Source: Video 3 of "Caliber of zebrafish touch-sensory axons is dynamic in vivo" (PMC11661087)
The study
The authors label single Rohon-Beard neurons, touch-sensing cells whose peripheral axons branch in the skin, in living, anaesthetised zebrafish embryos, and measure axon caliber by super-resolution microscopy.

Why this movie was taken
It gives close-up views of short stretches of peripheral axon in the proximal part of the arbor in the tail, at about 28-31 hours post-fertilization. Embryos carrying Isl1[ss]:Gal4, UAS:dsRed were injected with UAS:egfp-caax, so a sparse subset of neurons carries EGFP-CAAX, which marks the membrane. The signal appears dark on a light background; the two edges of an axon are its plasma membrane. Airyscan imaging, one frame every 5 min; no experimental perturbation is described. Scale bar 2 µm. The file appears to join several clips, introduced by text cards that are the authors' labels; the printed clock (min) probably restarts with each clip, which is not certain.

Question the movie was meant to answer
What, if anything, happens to the width and outline of an axon over minutes to about an hour or more?

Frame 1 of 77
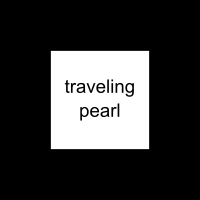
Rohon-Beard neurons are the touch-sensing cells of the early zebrafish: each soma sits in the dorsal spinal cord and sends a peripheral axon out to branch among the cells of the skin. At about 28-31 hours the arbor is still young, and its axons are very thin tubes of plasma membrane around microtubules, neurofilaments and moving organelles. Their caliber is set by a balance: cytoskeleton and cytoplasm fill the tube, while membrane tension and the cortical actin-spectrin lattice, with myosin II in other axons studied, tend to narrow it. Caliber matters because a wider axon has lower axial resistance and conducts faster. EGFP-CAAX is anchored to the membrane by its lipid tail, so the two edges of the axon report its width directly, though internal membranes may also carry some label.

The movie asks whether that width is fixed or fluctuates locally. No axon is visible yet, so its state cannot be judged; the frame holds only the authors' card, "traveling pearl". A pearl is presumably a local swelling between narrower stretches, and the label predicts that it will move along the axon. Such movement could reflect transported cargo stretching the membrane, or cytoplasm displaced by a shifting constriction; the coming frames must test this.

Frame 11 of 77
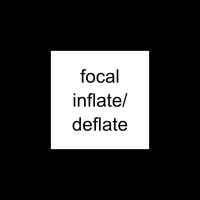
The axon does not hold a fixed caliber: within minutes its membrane tube swells and narrows locally. At 0-5 min this stretch is slightly uneven, about 0.4-0.55 µm wide. A broad swelling then grows nearly in place, to about 0.65 µm at 10 min and 0.75 µm at 15 min. About 2.7 µm farther along, a small bulge rich in EGFP-CAAX is present at 10 min and juts from one side at 15 min. At 20 min the broad swelling has largely subsided, leaving a shoulder, and a rounder pearl of about 0.65 µm sits near where the bulge was. By 25 min the pearl has gone and its site is an even 0.45 µm.

The authors read this as a pearl traveling. A move from the broad swelling to the pearl would be about 3 µm in 5 min, far slower than typical fast organelle transport (around 1 µm/s). But the small bulge kept its distance from the broad swelling from 10 to 15 min, so the pearl could instead have grown from it as the other swelling emptied; 5-min sampling cannot decide. Either displaced cytoplasm or stop-and-go cargo would fit.

The next card, "focal inflate/deflate", predicts swelling and shrinking without travel.

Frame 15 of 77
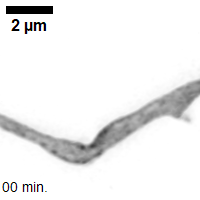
A second stretch of axon now appears, and the clock reads 00, which supports a restart with each clip. This is a starting state, so nothing has yet inflated or deflated. Caliber already varies along the tube: about 0.55 µm in the thinner stretch, 0.9-0.95 µm as it enters a sharp bend, a shallow pinch of about 0.7 µm at the bend, about 0.9 µm just beyond it, about 0.7 µm farther on, then wider again where the membrane is drawn out into a pointed corner. That corner carries a faint, thin process, probably a filopodium or the base of a small branch, so the width there is partly branch geometry rather than swelling.

EGFP-CAAX is densest on the inner side of the bend, where membrane may be folded or seen edge-on; clustered internal membrane is another possibility. The axon probably bends around neighbouring skin cells, which are unlabelled. If the authors' label holds, one site should widen and narrow in place while its neighbours stay steady.

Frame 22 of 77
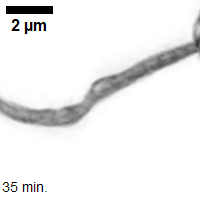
This stretch inflates and deflates mainly in place. Just beyond the bend, the axon widened from about 0.9 µm to a one-sided bulge of about 1.2 µm within 5 min, while the tube a little farther on thinned to about 0.55-0.6 µm. At 10 min the swelling was about 0.9 µm and the neck beside it had pinched to about 0.4-0.45 µm. The swelling reached about 1.1 µm again at 25 min, slimmed to about 0.7 µm by 30 min, when the neck was barely distinguishable, and is now about 0.8 µm beside a re-formed neck of about 0.55 µm. No pearl clearly moves away, so this probably reflects cytoplasm moving locally under changing cortical tension, or bulky cargo lodging there. The current swelling holds a clear oval outlined by EGFP-CAAX, possibly a large vacuole-like organelle, although an optical section through the lumen could look similar.

Dense puncta lie on the bend side at 5-10 min and inside the swelling at 5-15 min, and none stand out by 20 min; they are probably endosomes or other membrane-rich cargo passing through. The side process is a stub at 10 min and no longer seen by 20 min, which favours a filopodium over a stable branch.

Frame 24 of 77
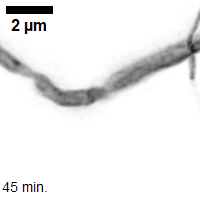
Caliber now changes along a whole stretch as well as at single points. Beyond the bend the oval had gone by 40 min, and more than 3 µm of axon had widened together, from about 0.6-0.65 µm at 35 min to about 0.8-0.9 µm, remaining near 0.8 µm at 45 min. A large vacuole therefore was not needed to hold it open, though it may only have left the optical section. The edges are a little blurred, which could add slightly to the width but not explain the whole change. The original neck persists at about 0.55-0.6 µm.

On the near side, the tube was fairly even, about 0.6-0.7 µm wide, at 35-40 min. By 45 min it has pinched at one point to about 0.4 µm, leaving a blunt shoulder where it widens again toward the bend. Tightening of the actomyosin cortex at that spot may contribute; lower local pressure or departing cargo could look similar. A faint EGFP-CAAX spot lies just outside the new constriction, perhaps stalled endosomes or folded membrane.

Farther along, a thin process extends from both sides of the axon, probably a crossing neurite, though filopodia are possible.

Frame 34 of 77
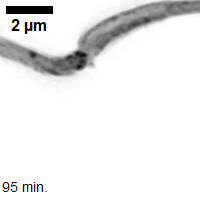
The axon beyond the bend deflates and refills repeatedly while a neck or sideways step stays beside it, so caliber here is reversible and local. That side slimmed to about 0.55 µm by 55 min, with 0.45 µm at its thinnest, widened to about 0.8 µm at 60 min, was about 0.7 µm again at 70 min, then swelled next to the neck to 0.9-1.1 µm from 75 to 95 min. The bend side also varied, between about 0.7 and 0.85 µm on average, but not in steady opposition to the far side. Cytoplasm exchanged only across this neck therefore does not explain the pattern. The near-side pinch relaxed by 65-70 min, and a shallower narrowing followed there at 75-90 min.

From 75 min the tube is stepped sideways at the neck, perhaps because a neighbouring skin cell presses or pulls there; that could sustain the neck, as could local actomyosin.

EGFP-CAAX-rich puncta appear at the bend side of the neck by 50 min and come and go: sparse at 75 min, a very dense spot at 80 min, and the largest cluster at 95 min. These are probably endosomes or other organelles delayed at a bottleneck, though folded membrane at the kink would look similar. Some puncta also lie just beyond the neck at 80-85 min, so it may be only a partial barrier.

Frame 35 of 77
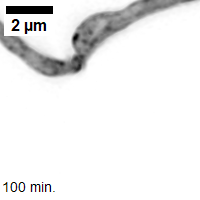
The axon beyond the neck has rounded up into its most pearl-like form in this clip. Within 5 min a long, broad stretch became a shorter bulge about 1.2 µm wide, tapering to roughly 0.75-0.8 µm within a couple of micrometres. At the same time a second, shallower pinch, about 0.65 µm wide, formed on the bend side where the tube had been near 0.8 µm, leaving a small bead between the two constrictions. Narrowing there as the far side bulges could mean that cytoplasm was squeezed across the neck, perhaps by local actomyosin. The bulge could also have filled from farther along the axon, and the two sides did not trade width consistently earlier in the clip.

Much of the dense EGFP-CAAX cluster has gone from the bend side. What remains outlines the bead, while a very dense spot sits at the edge of the bulge beside the neck and several fainter puncta lie inside it. Some organelles, probably endosomes, may therefore have crossed, supporting a leaky neck rather than a seal, but none can be followed across the 5-min gap.

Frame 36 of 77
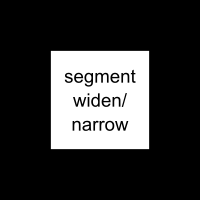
No axon is in view, so nothing new can be said about its state; the authors' next card, "segment widen/narrow", ends the second clip. In that clip the axon beyond the neck swelled and slimmed repeatedly over 100 min, between about 0.5 and 1.2 µm, so caliber there was not simply growing toward a set value.

The new label predicts that a longer stretch will change width together, rather than one bead; the second clip already hinted at this when more than 3 µm of axon widened at 40 min. That asks more of the cell: doubling the diameter of a tube takes about four times the cytoplasm and twice the membrane per unit length. Both would have to come from neighbouring axon, or the membrane partly from vesicle fusion. Coordinated change would suggest that cortical tension or cytoplasmic pressure is shared along the segment. A skin cell flattening the axon could also widen it in this view without adding volume. The coming frames should show whether both edges move together and whether neighbouring stretches slim in exchange.

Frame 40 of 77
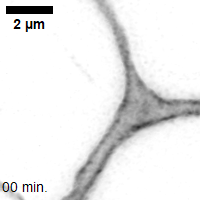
A third site opens on what is probably an axon branch point, where one membrane tube splits into three arms around a triangular node about 1.8 µm across. The clock reads 00, so this is a starting state and no segment has yet widened or narrowed. The arms already differ: one is about 0.8 µm wide with two well-separated membrane edges, bulging on one side to about 0.95 µm before it narrows some 4 µm from the node's centre; one is about 0.75-0.8 µm; and the third is about 0.45 µm with edges that barely separate, either because its lumen is thin or because it leaves the focal plane. Which arm leads back to the soma is not shown.

The node's smoothly concave sides are what membrane under tension would form when pulled by three arms. The node also offers a local store of cytoplasm and membrane that a segment could draw on or return to. EGFP-CAAX is dense along one side, perhaps from folded membrane or organelles pressed against it. The test is whether one arm changes width along its length while the node or other arms change oppositely.

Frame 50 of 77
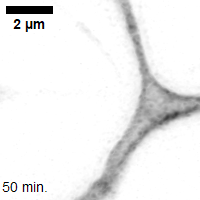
Caliber changes differently in each of the three arms, and the node itself shrinks, so neighbouring parts of the axon share no single width. The widest arm keeps a one-sided bulge and a narrowing 3-4 µm from the node's centre, while its stretch next to the node does most of the changing. That stretch is about 0.65 µm at 10-20 min, about 0.7 µm at 35 min, 0.9 µm along roughly 2 µm at 40 min, 0.7 µm again at 45 min and about 0.8 µm now. The authors' segment widening and narrowing therefore both occur within 5 min. The thinnest arm widened to about 0.55 µm at 20-25 min, then narrowed to about 0.35-0.4 µm near the node from 35 min. The third arm varied between about 0.7 and 0.9 µm.

The node shrank from about 1.9 µm across until 25 min to about 1.7 µm from 35 min, just before the arm's widening, so it may have supplied cytoplasm; but it did not regrow when the arm thinned at 45 min, and supply from beyond the view is possible. The thinnest arm also straightened, so tissue stretch or a small change of focal plane might have reshaped arm and node together.

EGFP-CAAX along the node's edge condensed into a spot at 25 min, faded by 40-45 min and is dense again, favouring mobile organelles or transient folds over a fixed structure.

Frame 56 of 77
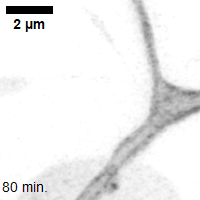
The widest arm keeps its neck while the stretch between neck and branch node fills and empties. The neck, about 2.5 µm from the node's edge, stays near 0.6-0.7 µm. At 55 min the arm thins to about 0.55-0.65 µm on the node side of it; by 60 min that part has refilled to about 0.85 µm, leaving a narrower collar at the node. It is a nearly even 0.8 µm tube at 65 min, bulges on its outer side behind a collar of about 0.65 µm at 70 min, and is about 0.9 µm wide at 80 min. The thinnest arm changes oppositely at 55-60 min, widening from about 0.36 to 0.55 µm and returning to 0.35 µm. Cytoplasm may have passed between the arms then, but this is one episode and the arms show no steady exchange. The node remains smaller than at the start, about 1.5-1.7 µm across.

The arm now also meets the node at a sharper corner, so outside pulling or pressing may contribute. A faint rounded body, perhaps a neighbouring cell coming into the optical section, appears beneath the arm at 75 min and covers more of the view at 80 min. A dense EGFP-CAAX spot beside the axon at 80 min could be a short protrusion or shed membrane. The dense label along the node's edge fades again.

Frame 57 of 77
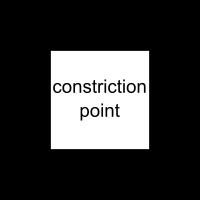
No axon is in view, so its state cannot be judged; the authors' next card, "constriction point", closes the third clip. Over those 80 min one arm shifted between roughly 0.55 and 0.95 µm, sometimes evenly and sometimes as beads, while the thinnest arm ranged from about 0.35 to 0.55 µm. Caliber there thus changed arm by arm, and widening was reversible.

The new label moves attention from swellings to the neck between them. A neck of 0.4 µm in a 0.8 µm axon has about one-quarter of the cross-section, enough to hinder bulky organelles, though so short a stretch would probably slow conduction little. A local actomyosin ring could hold it, as could a skin cell pressing from outside, or a neck could simply be what remains between two swellings. A neck that keeps its place and width while its flanks change would favour a local restraint; one that drifts or opens as the flanks empty would favour the passive explanation.

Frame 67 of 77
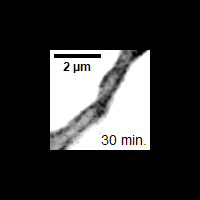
This clip enlarges the widest arm of the branch point just seen, over the same minutes, and its constriction is shallow and changeable but recurs in nearly the same place. At 0-10 min the tube narrows beside a slight bend to about 0.65-0.75 µm, with flanks of roughly 0.8-0.9 µm. At 15 min the neck is hard to see: the bend is about 1.0 µm wide and packed with EGFP-CAAX, while the flank toward the node has slimmed to about 0.75 µm. A narrowing of about 0.7 µm is back at 20 min and about 0.65 µm at 25-30 min. The neck is also a sideways step, with the flank toward the node displaced to one side.

Membrane-rich cargo, probably endosomes, may have stretched the neck while passing and let it recoil, though relaxing actomyosin, cytoplasm shifting from the slimmer flank or a change of optical section could look similar. Recurrence at one place suits a local restraint, such as cortical actomyosin or a neighbouring skin cell, but with so shallow a neck a passive gap between swellings remains possible.

A faint protrusion touches the outer side of the bend at 5-10 and 20 min, so this spot may repeatedly put out filopodia or small blebs. A thin line crossing both sides of the wider flank at 0 min is probably another neurite; it is gone by 10 min.

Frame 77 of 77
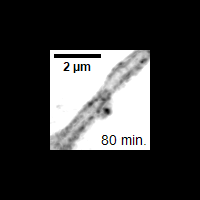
The constriction keeps nearly the same place while the axon around it changes, and it tightens later in the clip. At 35 min it is masked by EGFP-CAAX-dense membrane, at 40 min it is about 0.6 µm, and at 45 min the node side thins to a similar width so that it hardly stands out. At 55 min parts of both flanks slim to about 0.45-0.6 µm, leaving the dense neck region wider than they are. The flanks then refill to about 0.75-0.8 µm, and the neck is again visible at its old site, about 0.6 µm at 60 min and 0.5-0.55 µm from 65 to 80 min. A return after the flanks emptied favours a local restraint. The axon is nearly straight at 45 min and from 60 min, so a sharp kink is not required. A persistent actomyosin cortex or a skin cell's grip could hold the neck; neither is labelled. In zebrafish, skin-cell membrane domains often lie against sensory axons by 32 hours, before sheaths are evident (PMC6450671), so contact is plausible.

A faint protrusion is again seen beside the neck at 60 min, and an EGFP-CAAX-rich spot appeared at its edge at 70 min. By 80 min a rounded side bulb, about 0.5 µm across, holds a dense spot there. It is probably a bleb or budding protrusion, though a shed vesicle is possible.

Across the clips, axon caliber fluctuates locally and reversibly, while some necks persist or recur.

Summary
Rohon-Beard axons are soft membrane tubes whose local caliber reflects cytoskeleton and cytoplasm filling them, opposed by membrane tension and cortical actomyosin; in rat hippocampal axons, inhibiting myosin II widens them about 1.3-fold (PMC7105375). In the first clip, swellings rearranged within 25 min: a 0.65 µm pearl formed near an earlier small bulge and was gone 5 min later. In the second (0-100 min), one side of a neck swelled and slimmed repeatedly, between about 0.5 and 1.2 µm, and at 40 min more than 3 µm of axon widened together. In the third (0-80 min), one arm of a probable branch point changed between about 0.55 and 0.95 µm, the thinnest arm between 0.35 and 0.55 µm, and the node shrank from about 1.9 to 1.7 µm across.

The fourth clip enlarges the third clip's widest arm over the same minutes, so the movie shows three sites, not four. Its constriction was shallow at first (0.65-0.75 µm), was masked at 15 and 35 min, and was 0.5-0.55 µm wide from 65 to 80 min.

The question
Axon width and outline change locally, reversibly and within 5 min, without steady growth toward one caliber. The movie answers this clearly for these stretches: frames 15-35 show repeated inflation and deflation, frames 40-56 an arm filling and emptying, and frames 61-77 a recurring neck on that same arm. It answers the "traveling pearl" only partly (frames 5-10), because 5-min gaps cannot separate movement from growth in place, and a small bulge was already near the pearl's site 10 min earlier. It does not identify the cause, or show how common these changes are. Width in one view is not volume, so flattening or focus could account for some changes.

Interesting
First, some necks persist or recur while their flanks change (frames 15-35, 61-77), often where the tube also steps sideways. This could mean a fixed cortical restraint or a skin cell's grip; I am fairly sure of the recurrence, unsure of the cause. The faint rounded body near the neck from 75 min does not decide this, since unlabelled skin cells may have touched the axon throughout. Labelling myosin II, actin and skin membranes, then inhibiting myosin or cutting the adjoining skin cell, would separate these.

Second, EGFP-CAAX-rich puncta gathered intermittently beside the second clip's neck from 50 to 95 min, and some later lay beyond it. Necks may delay organelles; moderately unsure. Second-scale imaging of endosomes, lysosomes and mitochondria with the membrane would test this.

Third, faint protrusions touched the axon beside the recurring neck at 5-10, 20 and 60 min, and a side bulb with a dense spot stood there at 80 min (frames 56 and 77, the same event). The site may repeatedly form blebs or filopodia, or shed membrane; low confidence. Longer, faster volumetric imaging with labelled skin cells would show retraction, growth or uptake.

